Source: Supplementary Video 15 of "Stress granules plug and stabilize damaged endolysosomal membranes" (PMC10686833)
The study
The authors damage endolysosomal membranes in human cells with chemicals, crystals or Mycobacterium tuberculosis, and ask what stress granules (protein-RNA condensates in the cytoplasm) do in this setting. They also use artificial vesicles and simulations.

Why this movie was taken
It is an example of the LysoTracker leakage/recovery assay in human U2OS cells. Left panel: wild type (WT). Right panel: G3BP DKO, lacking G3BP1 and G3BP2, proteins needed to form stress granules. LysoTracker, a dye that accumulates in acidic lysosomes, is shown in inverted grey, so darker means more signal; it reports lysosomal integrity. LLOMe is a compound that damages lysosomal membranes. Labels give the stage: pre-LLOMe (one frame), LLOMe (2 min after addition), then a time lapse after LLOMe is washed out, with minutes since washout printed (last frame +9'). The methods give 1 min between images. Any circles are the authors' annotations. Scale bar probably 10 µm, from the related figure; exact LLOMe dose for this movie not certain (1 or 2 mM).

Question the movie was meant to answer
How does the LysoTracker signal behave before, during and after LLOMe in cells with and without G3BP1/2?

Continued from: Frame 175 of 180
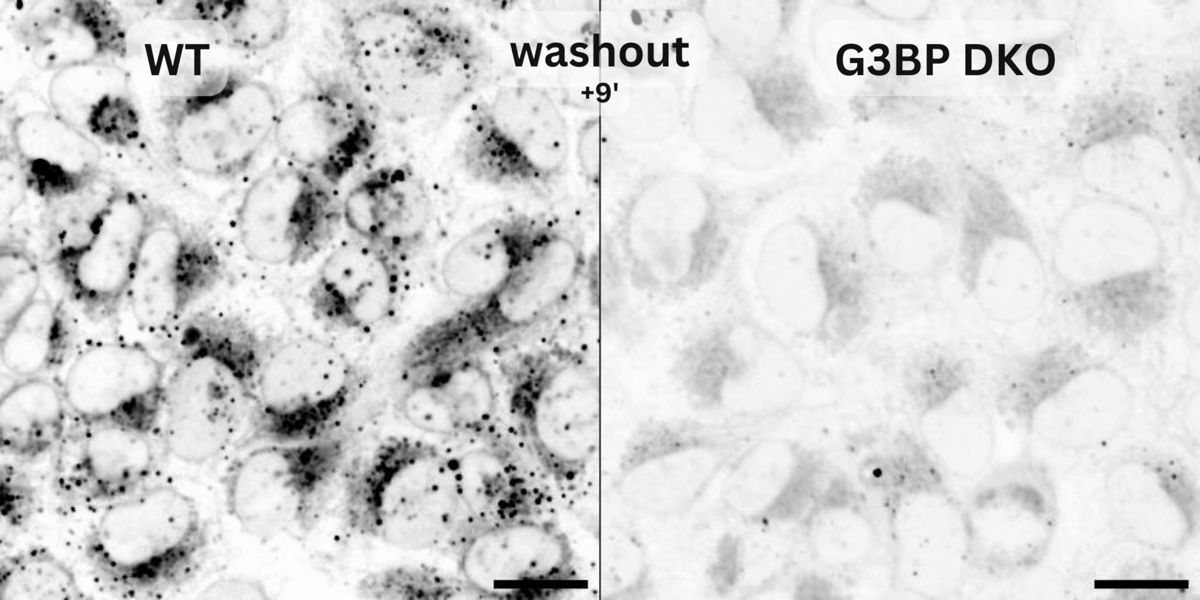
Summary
Lysosomes stay acidic when V-ATPase pumping outpaces proton leak across a sealed membrane, and LysoTracker is trapped in that acid. Before LLOMe, wild-type and G3BP DKO cells both hold many loaded endolysosomes. By 2 min in LLOMe, most have lost their dye, as expected if the membranes leak; wild-type cells keep a few dark bodies and weak puncta, DKO cells almost none.

Within about 1 min of washout, wild-type lysosomes concentrate dye again. They refill quickly to +2', more slowly to about +4' (partly a focus effect), then hold their load to +9' while moving and regrouping, though recovery differs between cells. Strongly loaded puncta return to roughly four-fifths of their starting number. This speed suggests that existing organelles reseal and are re-acidified.

DKO cells regain perinuclear haze but only about one-twentieth of their strongly loaded puncta. One circled DKO body nearly fades by +1'; the other pales, darkens to a peak at +2', then fades from +2'30" onward. One small punctum is still dark at +9', but it was probably already dark in LLOMe. DKO lysosomes were acidic beforehand, so G3BP1/2 probably support membrane stability or repair after damage rather than acidification itself.

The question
LysoTracker is abundant in both genotypes before LLOMe (frame 1) and falls sharply in both by 2 min, more completely in DKO cells (frame 34). After washout, wild-type signal returns within about 1 min (frame 64), strengthens by +2' (frame 88) and persists to +9' (frame 175), although not equally in every cell. DKO signal stays mostly weak and diffuse (frames 103, 133, 175).

For this pair of fields, the movie answers the descriptive question clearly. It answers the mechanism only partly: there is one field per genotype, saturated puncta, some focus change and no label for stress granules or repair proteins. Heavier initial damage, poorer repair and impaired pumping remain unseparated.

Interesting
1. The black-circled DKO body regains dye and then loses it after +2'. Its membrane may seal weakly and reopen, or rupture. It keeps fading when the field sharpens again at +3'30", so a field-wide focus shift does not explain the loss. Confidence is low to moderate: it is one organelle, and it could leave the focal plane alone. Z-stacks with galectin-3 and a preloaded small dextran, in DKO cells with and without G3BP1 re-expression, would test this.

2. In wild-type cells, dye returns first in juxtanuclear clusters; scattered puncta fill in later, and by +9' the spread is close to that before LLOMe. Juxtanuclear lysosomes may reseal or re-acidify sooner, or lysosomes may move back outward. Confidence is low because the focal plane differs. Tracking LAMP1 with LysoTracker in three dimensions, with and without dynein inhibition, would separate these.

3. DKO cells keep granular perinuclear haze that never condenses into dark puncta. It may be dye in many leaky, weakly acidic lysosomes, or in other membranes. I am confident it persists, but not of its identity. LAMP1 colocalization, ratiometric pH measurement and bafilomycin would show whether it is lysosomal and still being pumped.

